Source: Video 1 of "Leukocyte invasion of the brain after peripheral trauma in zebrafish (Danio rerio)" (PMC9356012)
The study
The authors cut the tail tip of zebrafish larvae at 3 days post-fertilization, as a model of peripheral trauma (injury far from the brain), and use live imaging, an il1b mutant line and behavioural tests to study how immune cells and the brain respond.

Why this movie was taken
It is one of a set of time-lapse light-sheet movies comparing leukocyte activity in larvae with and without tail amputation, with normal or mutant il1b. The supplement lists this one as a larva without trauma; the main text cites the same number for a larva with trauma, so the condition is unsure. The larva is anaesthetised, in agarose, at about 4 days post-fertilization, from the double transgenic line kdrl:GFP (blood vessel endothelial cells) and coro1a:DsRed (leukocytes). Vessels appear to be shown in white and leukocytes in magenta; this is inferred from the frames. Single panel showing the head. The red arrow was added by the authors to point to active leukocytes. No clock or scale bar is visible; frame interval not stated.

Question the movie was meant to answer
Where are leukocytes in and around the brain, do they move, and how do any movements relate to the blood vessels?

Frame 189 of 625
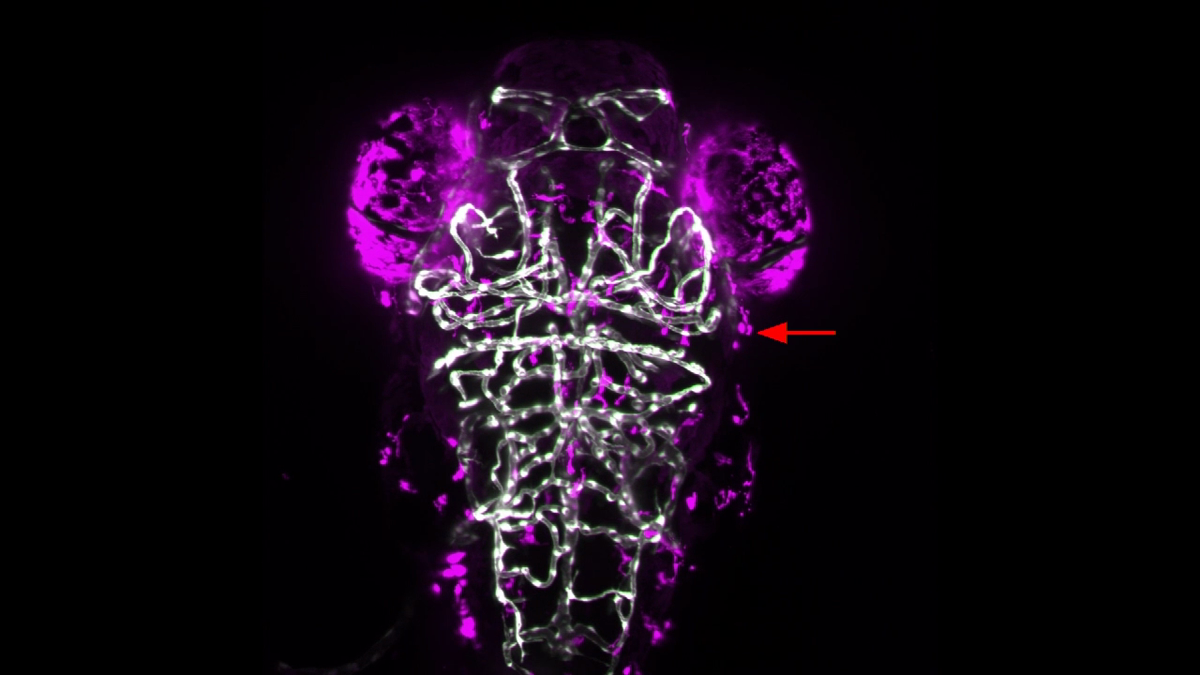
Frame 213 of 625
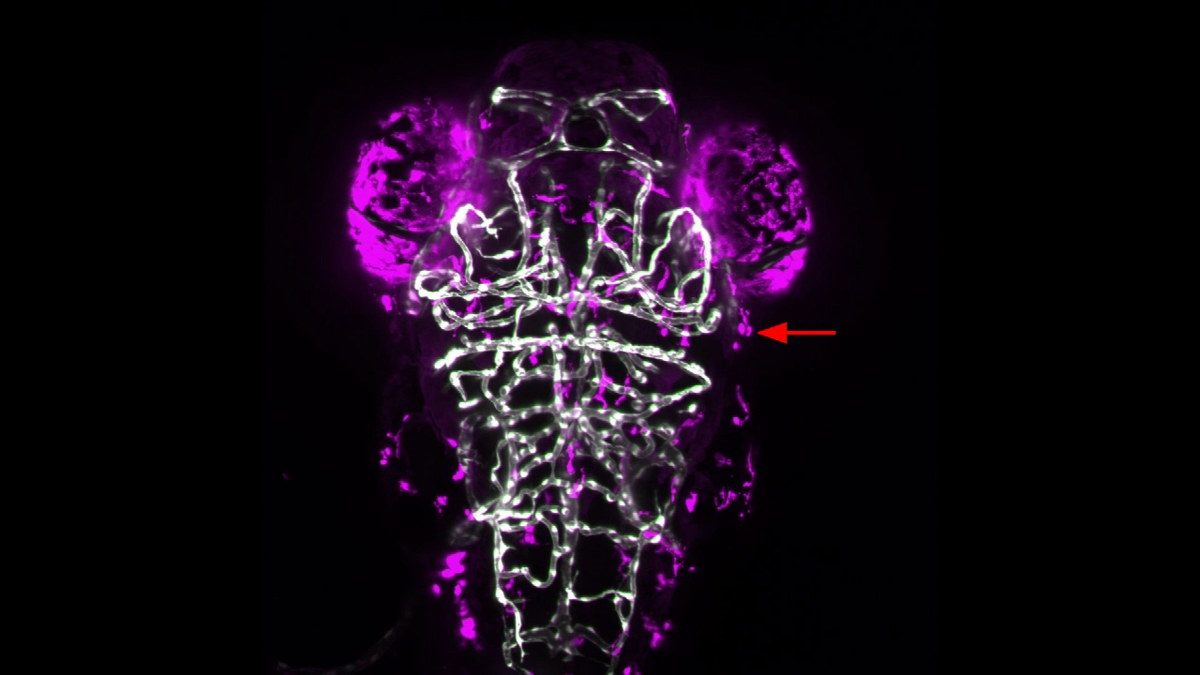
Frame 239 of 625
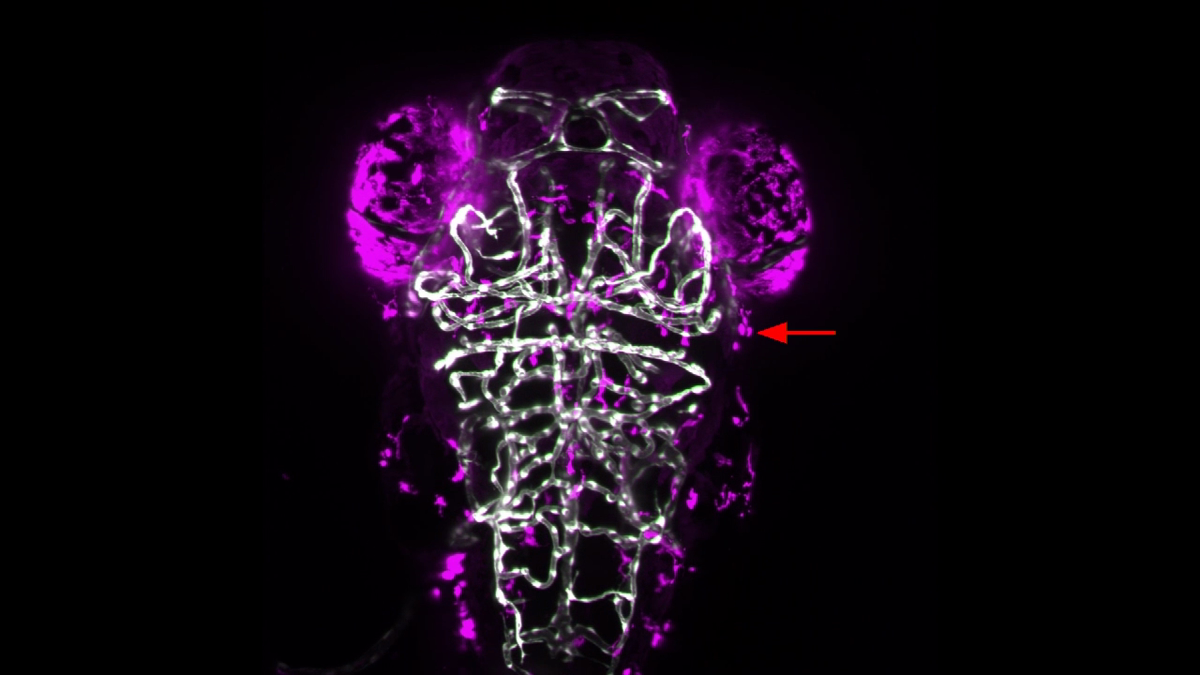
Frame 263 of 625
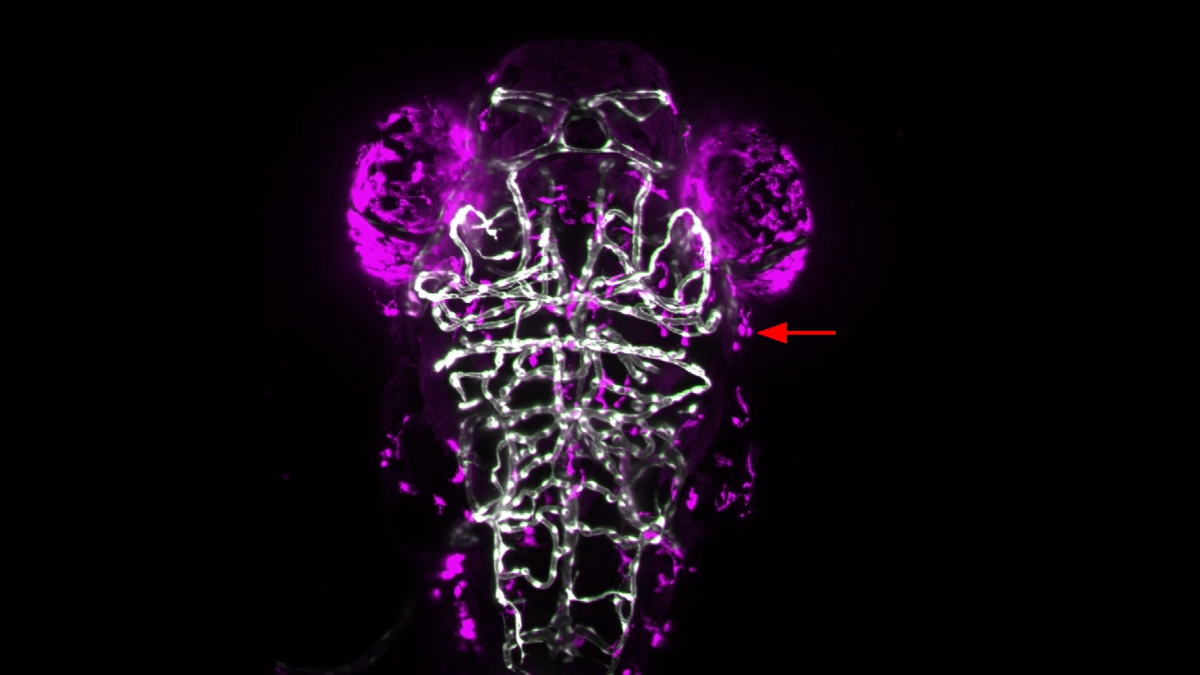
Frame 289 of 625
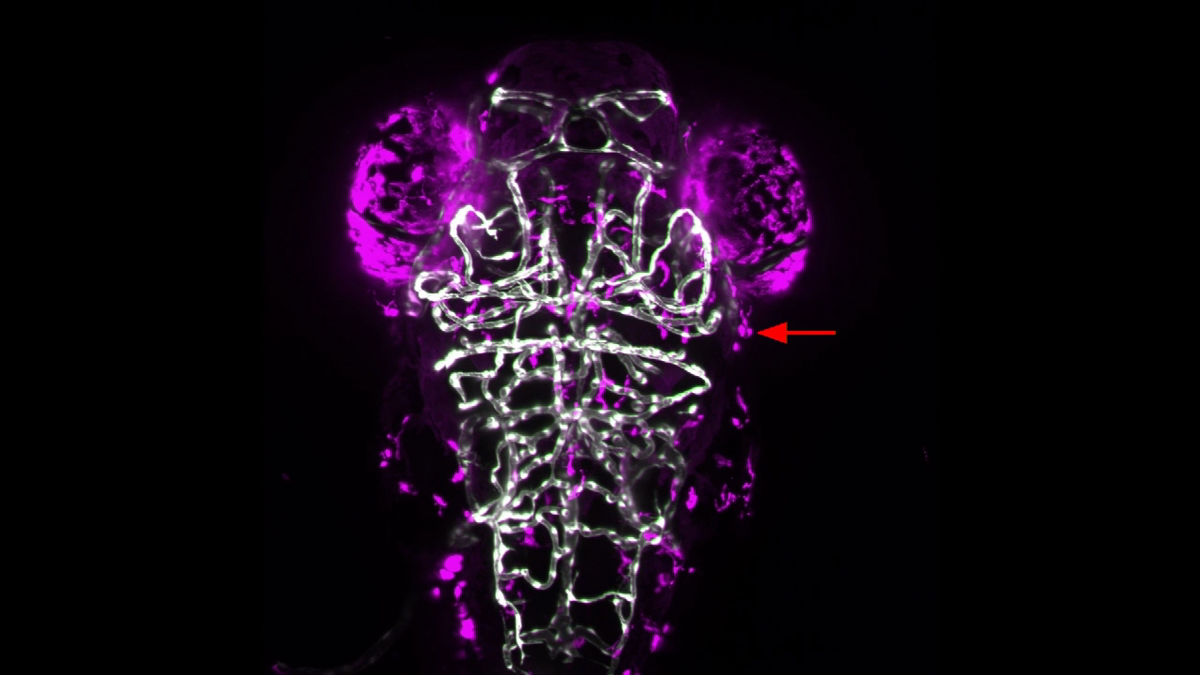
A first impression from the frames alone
A leukocyte takes the shape of a brain vessel and moves through a branch point in steps with long pauses. Seen: coro1a signal fills the fork by 189 and stays through 213. It is in the forward segment by 239, lies further forward at 304-321, and is reduced or gone at 339. At each stop it matches the vessel outline and does not spread into the tissue. Established: cells free in the blood would not normally stay at one site over several volumes, and mammalian patrolling monocytes crawl on endothelium. Inference: this is an adherent leukocyte crawling or being nudged inside a brain vessel. It could instead be a cell wedged in a narrow branch, a chain of different cells stopping in turn, or a flattened cell on the outer wall. Whether it moves with or against the flow is unknown, and that would separate active crawling from passive pushing.

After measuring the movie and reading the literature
A white blood cell steps along brain vessel
In one young zebrafish, a single white blood cell seems to stop at a fork in a small brain blood vessel, shift forward along it in two steps with pauses of several scans, and then vanish; it was seen once and the film cannot prove that it was inside the vessel.

First, what is missing. The movie is a projection with one colour for leukocytes and no flow marker. Lumen position, flow direction and cell identity cannot be tested in it, and the event was seen once: 1 event in 4 scored movies.

The observation is real. The 625-frame file contains 50 distinct volumes. A compact coro1a-positive object is absent from the fork of a medial midbrain vessel at v14, lies in it at v15-17, passes the crotch at v18, sits in the forward segment at v19-23, is 22 px further forward at v24-26, and is gone at v27. Its area (130-191 px) and summed signal (10,500-15,600 units) stay similar in 12 of 12 volumes. In one of these, v18, a second object appears in the stem. A dim strip on the same vessel wall is static and is not the moving cell.

Is it inside? Its width equals the vessel at the front stop. Shifting the whole track together at random reaches the observed vessel overlap (mean 0.89) in about 4% of 5,489 shifts, at each of three thresholds. Single volumes alone are not significant (p 0.06-0.31), and overlap drops to 0.75-0.79 at v25-26. Among 30 objects lasting at least 3 volumes, it is the only one that moved over 5 px and stayed at least 80% on vessel. This favours, but does not prove, a cell in the lumen.

It did not repeat. In-vessel objects in Video 2 are mostly single-volume (85 of 96). A Video 2 candidate that I first took for a similar held cell leaves the vessel for the tissue, so it counts against easy detection: tissue cells can look intravascular for several volumes.

I hold about 60% for one retained intravascular leukocyte, with passive wedging somewhat likelier than crawling because of the 22 px jump; about 22% for a cell on or over the vessel; about 15% for several cells in turn. Durations are inferred: about 38 s per volume if the Fig. 4d clock is min:s, hence 7-8 min.

The paper does not report it. It states that no leukocytes moved in or out of vessels, which this does not contradict, and Figs 1 and 4 and the supplement text do not show it. Intraluminal crawling and arrest are well described in mouse (PMC8485030, nearest; PMC4102563, PMC5332504). What is left is one possible example in a larval zebrafish brain. Single z planes and fast imaging with labelled red cells would settle it.

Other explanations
1. Passive plug nudged on by flow (about 35%, part of the 60%). For: fills the width, 22 px jump, sudden exit. Against: slow forward drift during the long pause.
2. Chain of different cells stopping in turn (about 15%). For: second object at v18 just as the first leaves the crotch; objects in the right branch at v27; the 22 px jump has no intermediate position. Against: one large object in 11 of 12 volumes, no empty volume, conserved signal.
3. Cell on the outer wall, or above or below the vessel in projection (about 22%, raised after the check). For: joint-shift p only about 0.04, falling overlap at the end, overrun at the crotch, and tissue cells in Video 2 that stay over vessels for several volumes before leaving. Against: entry and exit within one volume, no spread into tissue in 12 volumes.
4. Display or registration artefact (about 3%). Against: vessels are registered and the neighbourhood shows no such change.

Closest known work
Nearest: PMC8485030 (opened by passages), review of patrolling monocytes crawling inside mouse vessels, brain included, at about 6-17 um/min in small vessels, with stop-and-go motion. Same: slow, intermittent, intravascular. Differs: mouse, marked monocytes, known lumen.
PMC4102563 (opened by passages): mouse brain vessels in malaria; cells stationary for 30 s or longer scored as adherent.
PMC5332504 (opened by passages): monocytes crawling in mouse spinal cord vessels, about 1 per 10 min in naive animals.
PMC3419171 (opened by passages): zebrafish midbrain flow, BCA input and CVP drainage; no leukocytes.
PMC4992281 (opened by passages): bacteria clog zebrafish vessels; nothing like this in the passages read.
PMC8962364 (abstract only): capillary stalling by leukocytes in mouse brain.
Left as new: at most one example in a larval zebrafish midbrain vessel. No match in 8 searches of open papers, which is weak evidence of absence.

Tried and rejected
Using all frames as time points: only 50 volumes are distinct. First transient detector counted the red arrows in Video 2 (158 hits); replaced. Change-point splitting of Videos 3 and 4 over-segmented; replaced by a fixed 12.5-frame period. Claimed repeat in Video 2: withdrawn after a check. Claim of 87-99% overlap as strong evidence: weakened by the shift tests. Flow direction from single-volume objects: not possible. Comparison of conditions: rejected, one larva each and the Video 1/2 labels conflict between text and supplement.

